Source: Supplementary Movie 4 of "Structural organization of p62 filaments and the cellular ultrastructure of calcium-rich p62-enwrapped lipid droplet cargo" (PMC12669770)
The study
The authors examine the structure of p62/SQSTM1, and how p62 assemblies made from purified protein interact with two binding partners, poly-ubiquitin and LC3b. Other parts of the study look at p62 in cells.

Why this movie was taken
It belongs to a set of four in vitro movies of p62 alone or with its partners. There are no cells here. Preformed filaments of full-length p62, labelled on lysines with the dye Cy5, were mixed with GST-4xUb (four linked ubiquitins, 5 µM), and CFP-LC3b (LC3b fused to cyan fluorescent protein) was then added. p62 and LC3b were used at a few nM. Imaging is by TIRF microscopy, which mainly excites fluorescence close to the coverslip. Single greyscale panel; the channel is not stated for this movie (probably Cy5, i.e. p62). It is not stated how long after LC3b addition filming began. 200 frames, 100 ms exposure, 10 frames per second, about 20 s in all. Scale bar 1 µm.

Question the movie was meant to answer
After LC3b is added to p62 mixed with GST-4xUb, what are the size, number and motion of the fluorescent objects near the surface?

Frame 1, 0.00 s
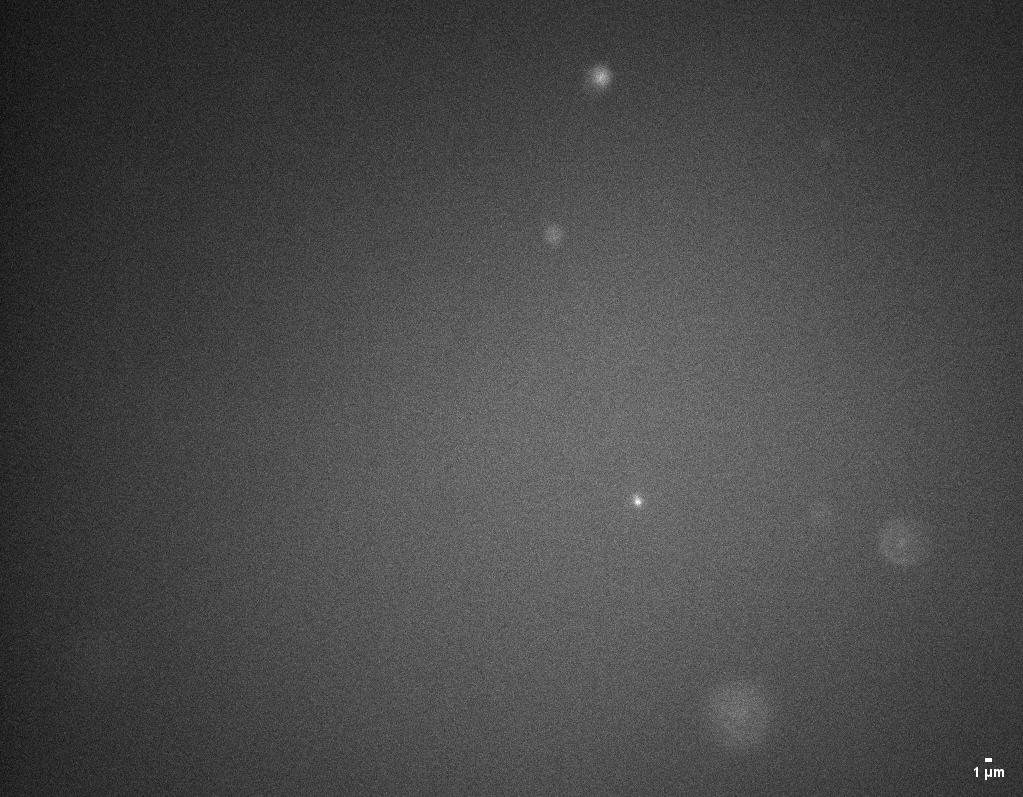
P62 is a cargo receptor for selective autophagy. From other work, its N-terminal PB1 domains join head to tail into filaments, its C-terminal UBA domain binds ubiquitin, and a short LIR motif docks onto LC3 on the growing autophagosome membrane. A single UBA grips ubiquitin weakly, but a filament displays many, so linked ubiquitins bridge filaments side by side into larger clusters [PMC5830917]. GST-4xUb should be an especially good bridge because GST dimerizes. In that system, soluble LC3B slowed cluster growth by binding the LIR. Here purified parts replace cell and membrane, and the experiment asks whether CFP-LC3b leaves preformed clusters intact, enlarges them or loosens them. The baseline is the companion sample with GST-4xUb but no LC3b: there p62 forms one irregular mass about 6 µm across that hardly moves.

At the start, p62 (if this is the Cy5 channel) is in a few scattered, separate assemblies, with only about half a dozen visible and no network or recognizable filament. One is a compact, bright spot about 1 µm across. The others are dimmer and broader, up to several micrometres; the faint discs are probably smaller assemblies out of focus, so their width does not give their true size. The diffuse haze may include dispersed protein, though out-of-focus light contributes too. One frame cannot show LC3b binding or which assemblies are mobile.

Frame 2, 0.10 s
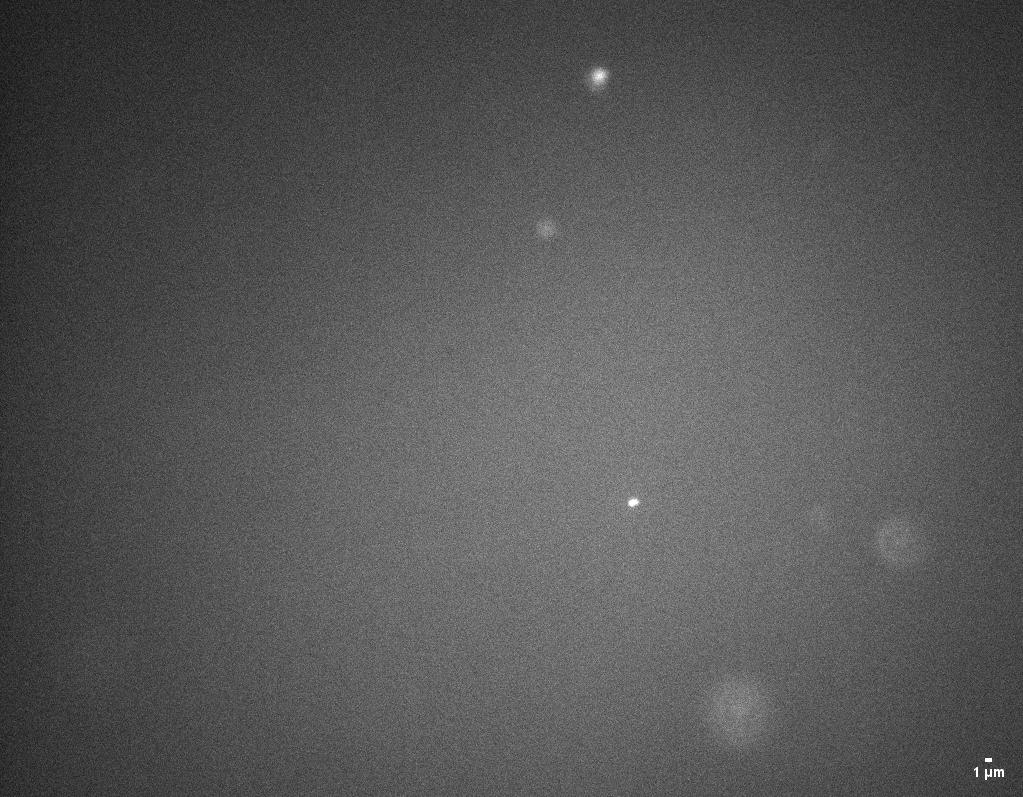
The p62 assemblies are mobile on this timescale: within 0.1 s the compact one shifts by about 0.7 µm and the dim one above it by more than 1 µm. Unequal steps fit Brownian motion of separate particles in solution, but all five of the brighter objects also shift leftward, by 0.2–1 µm, so a small movement of the fluid or sample may be added to it. One interval cannot give a diffusion coefficient. Even so, the compact assembly is clearly not stuck to the glass, and it already differs from the almost immobile p62–GST-4xUb mass seen without LC3b.

That assembly brightens by about a seventh, no more than the haze around it, so this reports stronger illumination after the first exposure, not added protein. The top assembly brightens more at its centre while its total light rises only about a tenth, as expected if it came closer to focus. The compact one looks slightly elongated, perhaps because a non-round body is turning or from motion blur. No assemblies visibly merge or break up.

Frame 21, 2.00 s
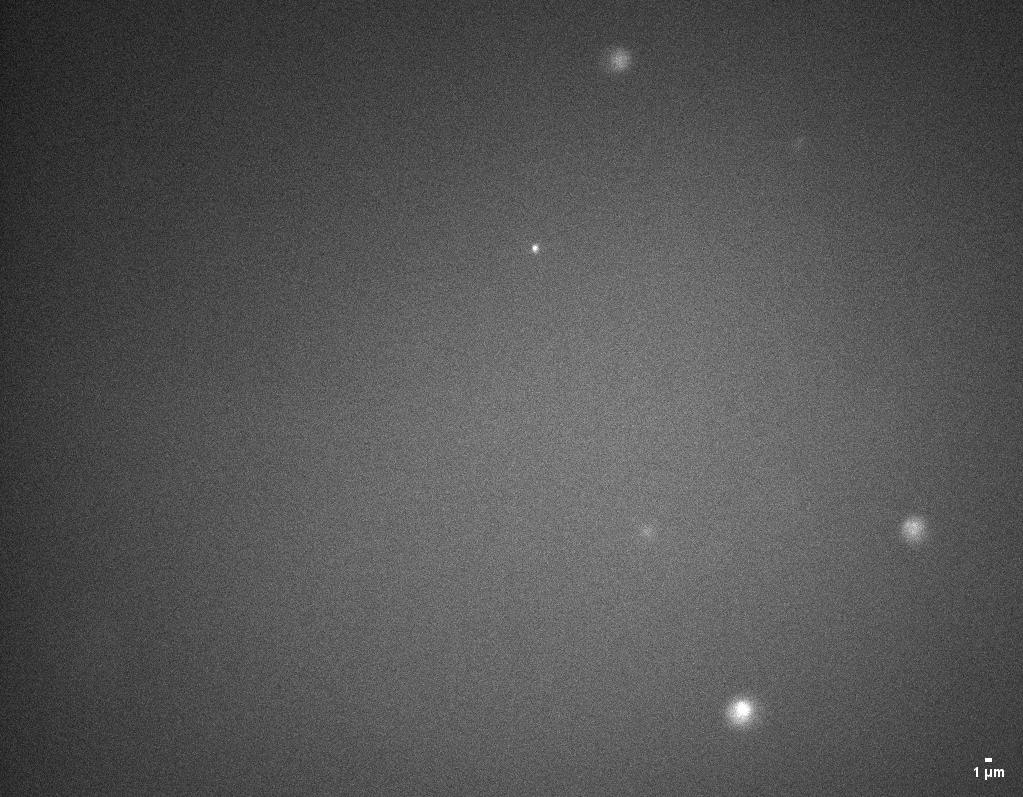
The p62 assemblies remain separate particles in solution, and their apparent swelling and shrinking is mostly focus rather than assembly or breakup. Four of the five brighter ones broaden and fade until about 1.4 s, then sharpen together by 2.0 s. The compact one also blurs, snaps back sharp at about 1.7 s, then dims as the others come into focus. Such synchrony points to a focal shift across assemblies lying at different heights.

The same moment has a sideways counterpart: between 1.5 and 2.0 s all five slide rightward together, by 1.2–1.9 µm. Independent diffusion would scatter them, so the sample, the objective or the fluid probably moved as focus shifted. The net steps since 0.10 s, from about 0.6 to 4.7 µm, therefore mix this shared shift with each particle's own wandering and would overstate diffusion. The assemblies' differing vertical shifts on the image over the same half second still show individual motion.

Fainter spots come and go, probably smaller assemblies crossing focus. No merging or dissolution is evident within these 2 s, and LC3b's effect remains unresolved.

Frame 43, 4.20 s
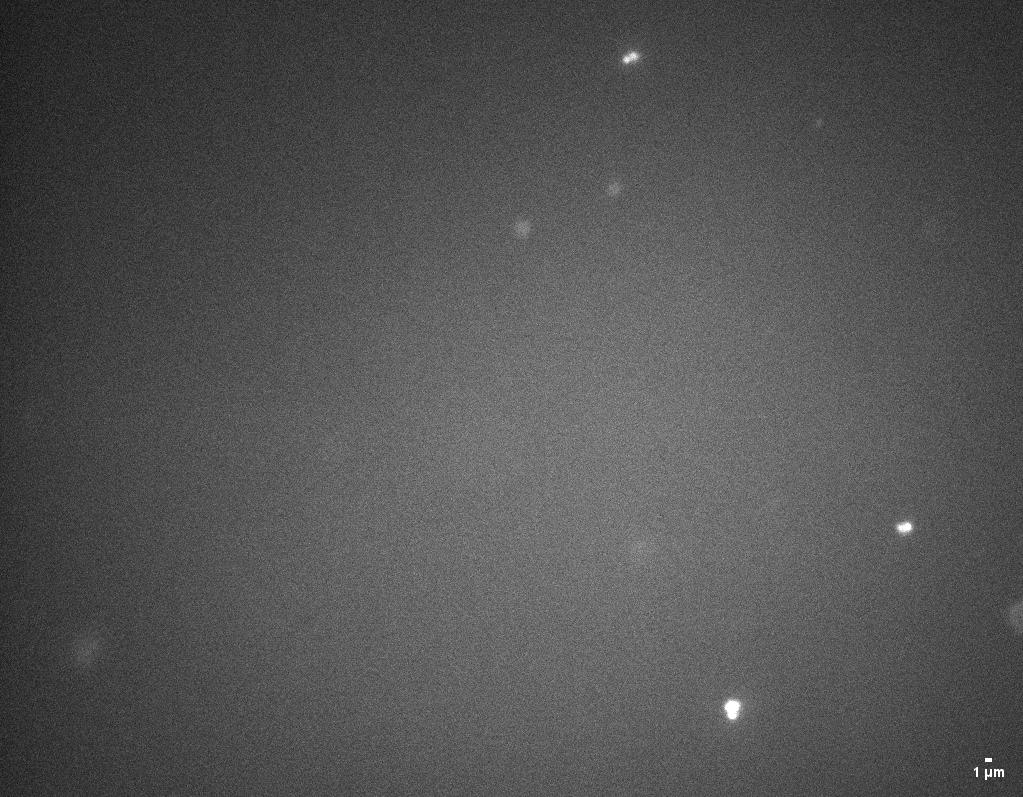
The larger p62 assemblies prove to be composites: as they come into focus, two resolve into paired lobes about 2 µm long and the brightest into a large lobe with a smaller one attached, about 3 µm long. The lobes travel together while their axis swings over fractions of a second, as expected for joined bodies tumbling in solution. GST-4xUb bridging could hold them together, but their joining was not seen. They do not visibly round up over about 2 s, perhaps because p62 filaments barely move within such clusters: in earlier work clusters recovered almost no p62 fluorescence after bleaching, and touching ones stuck without mixing [PMC5830917].

These three move only about 1.3–1.7 µm net. Treated as Brownian this is roughly 0.2–0.3 µm²/s, which in water implies bodies one to two micrometres across, matching their appearance. They are nevertheless smaller and far more mobile than the roughly 6 µm mass formed without LC3b, so they may be pieces of such masses loosened before filming, though none is seen coming off.

The right-hand doublet and the small assembly above centre broaden together at about 3.6 s and sharpen again by 4.0 s, while the compact one keeps fading. A shared focal shift across different heights explains this at least as well as separate vertical diffusion. No composite dissolves in this interval.

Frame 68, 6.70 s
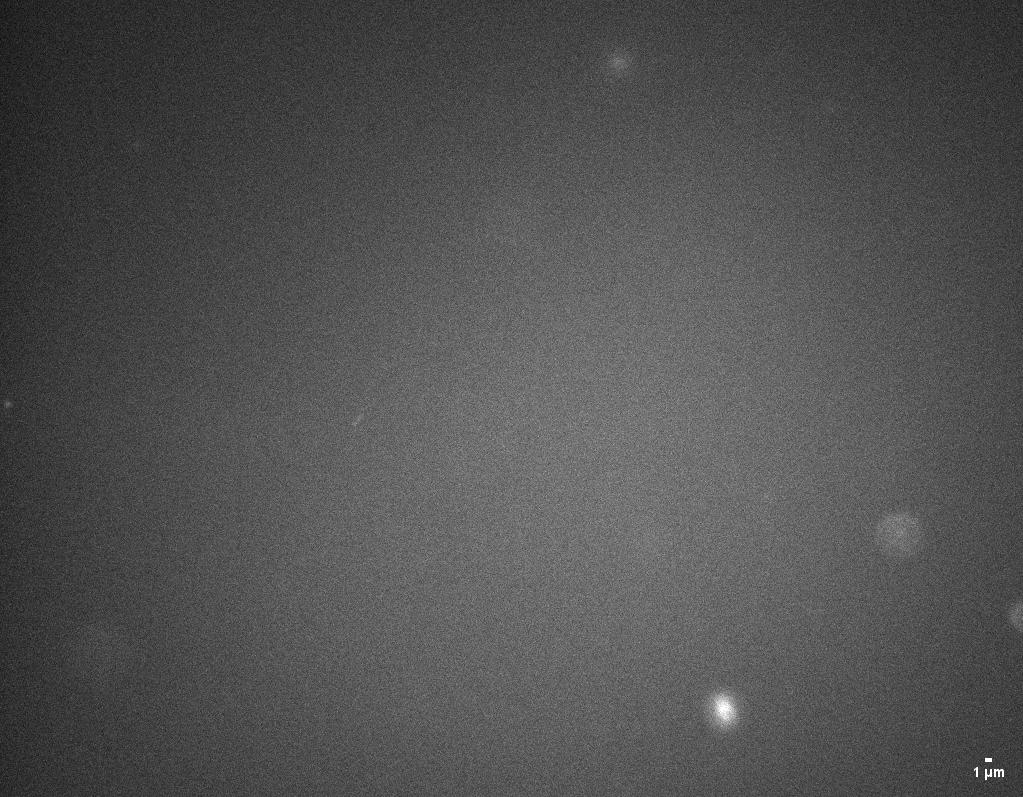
P62 seems to be present here as short filaments as well as clusters. Left of centre, a small assembly that looked like a dot from 6.3 s shows as a thin, straight rod about 2 µm long at 6.70 s, and near the right-hand doublet another looks rod-like at 5.4 s, then blurs and reappears as a dot by 6.3 s, as a tumbling filament seen partly end-on might. Filaments filmed without ubiquitin show similar dots of about 1 µm, so these may be filaments freed from clusters, or ones that never clustered. In earlier work, tetra-ubiquitin chains partly disrupted p62 oligomers whereas LC3B did not [PMC4684078], so LC3b could release filaments without dismantling them. Which applies cannot be seen here, and motion blur could also stretch a small particle.

The brightest composite keeps its attached lobe through about 5.7 s while the axis swings, extending the evidence against fast liquid fusion. The right-hand doublet broadens abruptly at 5.6 s and is a disc about 6 µm wide by 6.70 s; the top one fades and the brightest softens. These probably left focus rather than dissolved, since the assembly at the right edge was sharp at 6.2–6.3 s. Sideways, these clusters move only 1–2 µm, consistent with large bodies. No dissolution is demonstrable in this interval.

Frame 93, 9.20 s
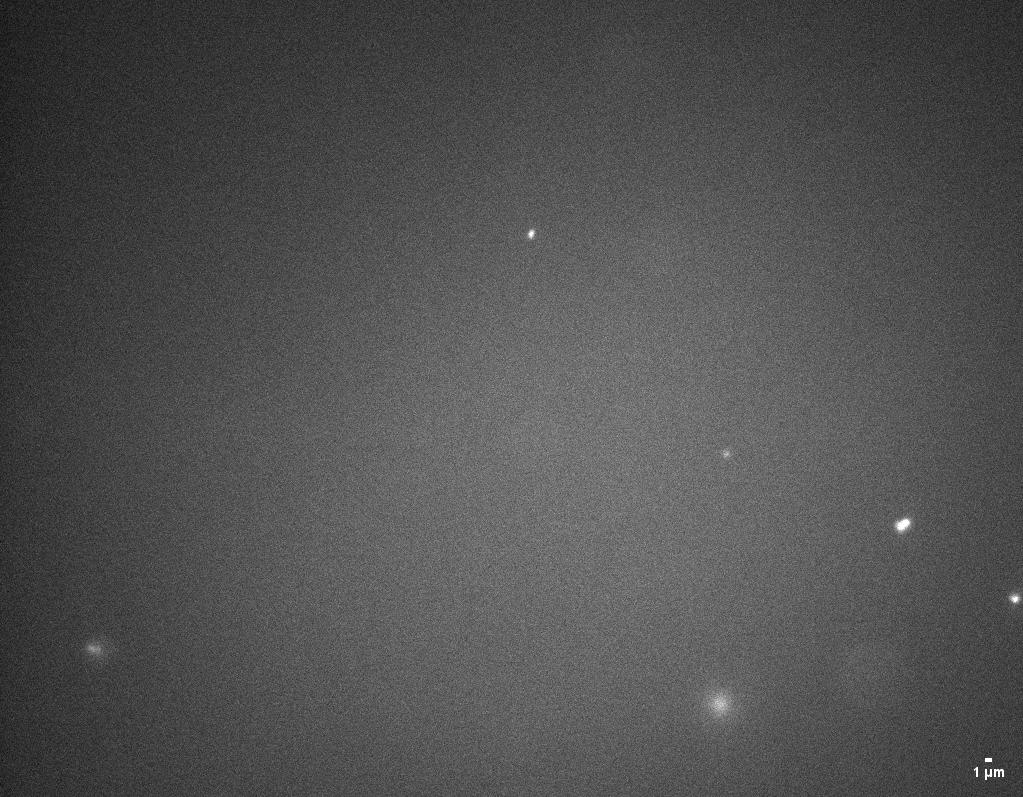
The p62 composites stay assembled: the right-hand doublet, an expanding, fading disc until 7.5 s, returns by 8.4 s as a compact body, still about 2 µm long and bilobed at 9.2 s. Its axis turns over the last second. The brightest composite also shows its attached lobe again from 8.1 to 8.9 s before blurring. These contacts thus outlast several seconds in the presence of LC3b without visible rounding or breakup, which probably reflects many ubiquitin bridges, or filament packing, that relax slowly.

The doublet, the left cluster and the right-edge cluster sharpen together at about 8.0–8.2 s as the top cluster fades, so they probably lie at different heights while focus shifts. Such rapid, shared refocusing outpaces diffusion of bodies this large. The "new" spot above centre first appears as a faint disc, so it came into focus rather than assembled; it lies where a small assembly was seen in the first seconds and may be the same one.

A small assembly wanders about 5 µm in 1.2 s, appearing as dot, rod and dot, which supports tumbling short filaments. The doublet moves under 2 µm across the whole interval.

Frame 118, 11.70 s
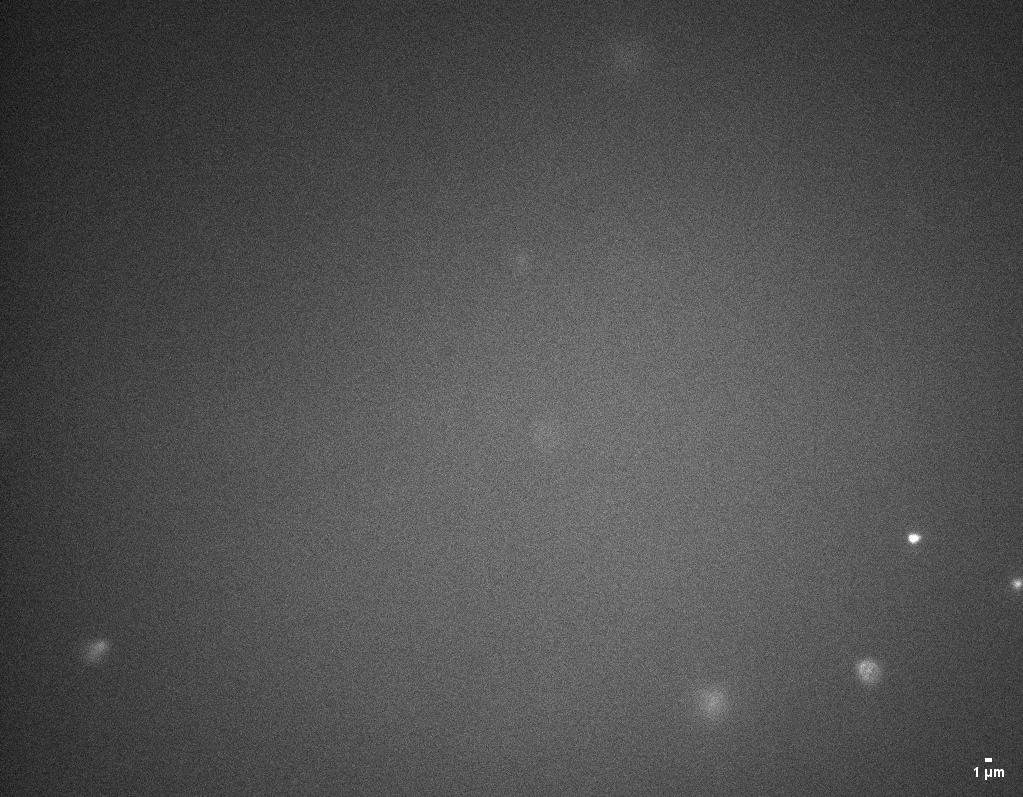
The p62 clusters keep tumbling as intact bodies, with no lasting breakup, merger or growth. The right-hand doublet swings from oblique at 9.2 s to upright at 10.0 s and is still plainly two-lobed at 10.9 s. By 11.7 s it looks shorter and nearly single, probably because its axis now points toward the viewer; slow compaction can't be excluded until its lobes reappear. At 10.4 s it hints at a third lobe, so it may contain more than two joined parts.

The lower-right cluster shrinks from a disc about 8 µm wide to a compact spot at 10.9 s, then becomes a textured disc again 0.4 s later. Protein can't condense and disperse that fast, so this is focus, and the texture isn't internal structure. The right-edge cluster blurs as this one sharpens, again suggesting different heights.

The clusters at left and bottom drift by only about 1 µm or less, as expected for large bodies. Any LC3b effect is not visible here.

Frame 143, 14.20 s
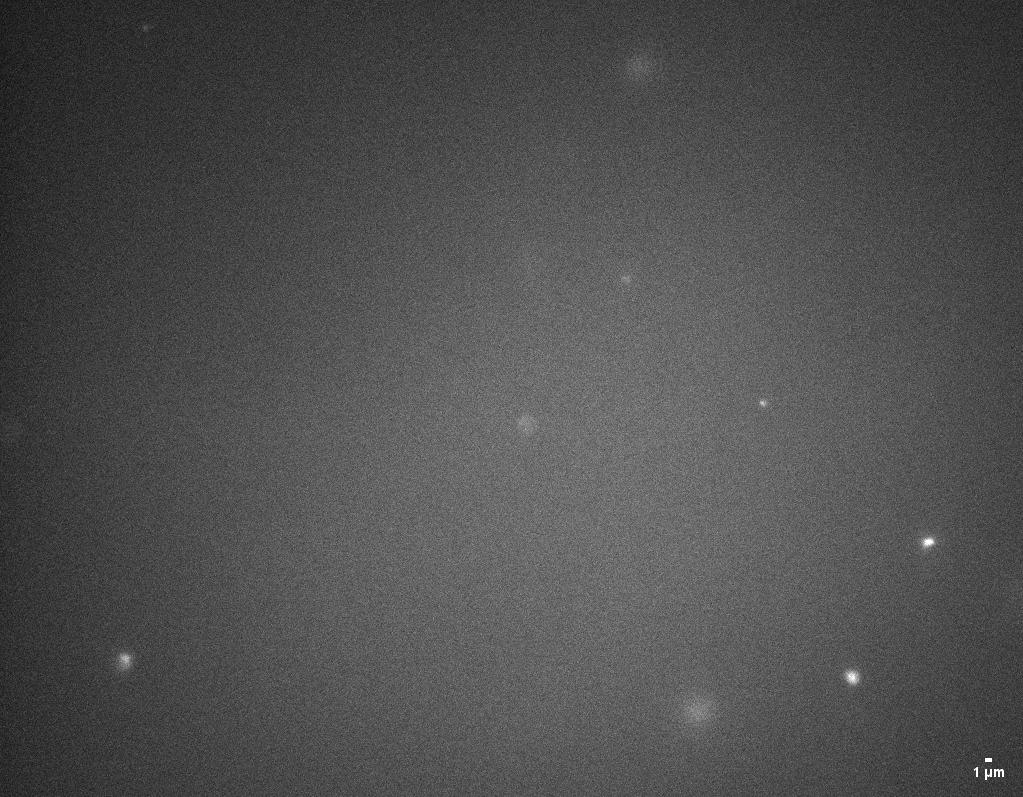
The p62 clusters remain joined, and the doubt about the right-hand doublet is largely settled: its two lobes are plain again at 12.1–12.5 s, so its short, single look at 11.7 s reflected orientation, not compaction. It then blurs at 13.8 s and returns elongated along a different axis. The bottom cluster, a soft disc for most of the interval, resolves at 13.7–13.9 s into an irregular body of several lobes, roughly 3 µm across. Such lumpy shapes suggest subunits held by ubiquitin bridges that relax too slowly to round up.

The top and bottom clusters sharpen by 13.8 s as the left, lower-right and doublet clusters blur, and this reverses within 0.4 s. That strongly supports different heights and a shifting focus; the two small spots new at 14.2 s probably entered focus too.

Most large clusters move about 2–2.5 µm in differing directions, but the left one travels about 4 µm, mostly rightward. It is not simply a smaller, faster particle, because its individual steps are among the smallest of any cluster here; a local drift of the fluid, or a rare Brownian run, is more likely. No cluster disperses or grows in this interval.

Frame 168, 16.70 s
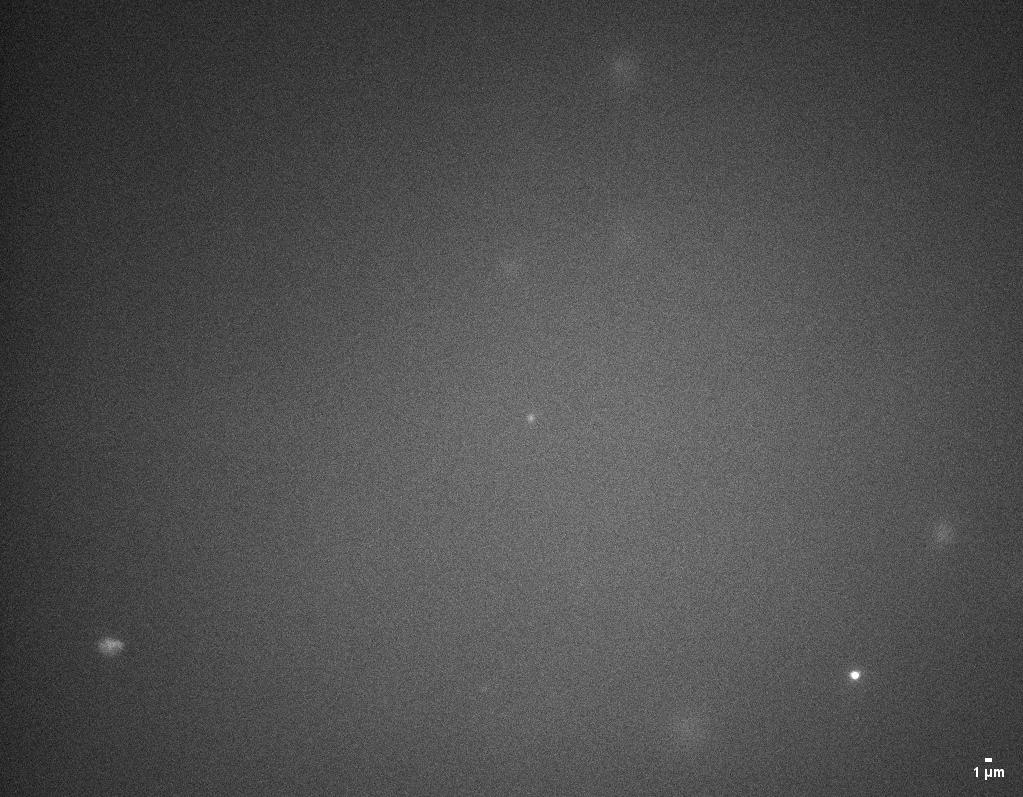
P62 clusters continue to drift and tumble intact. Fewer are bright at the end, but several fainter ones remain as broad discs that left focus, so this isn't evidence of dissolution now. The left cluster looks compact at 14.2–14.6 s and then lumpy and 2.5–3 µm wide again, so its parts have neither rounded up nor separated. The lower-right one alternates between an elongated body about 1.7 µm long and a nearly round spot about 1.4 µm across, changing within 0.1–0.2 s, for example at 14.7–14.9 s and again at 15.6–15.8 s. Such quick, repeated reversals mean mainly rotation, not compaction.

The right-hand doublet blurs, nearly refocuses at 15.9 s and blurs again, while the small central assembly flickers on its own schedule and the lower-right cluster stays fairly sharp from 14.3 s except for a dip at 15.1 s. Here a shared focal shift cannot explain everything, so the clusters' own vertical diffusion probably contributes, especially for the small one.

Above centre, one small assembly fades as another emerges from a faint disc more than 15 µm away, so these are two particles rather than one jump. To their right, a short rod probably turns from oblique at 15.0 s to upright by 15.4 s, consistent with a tumbling filament.

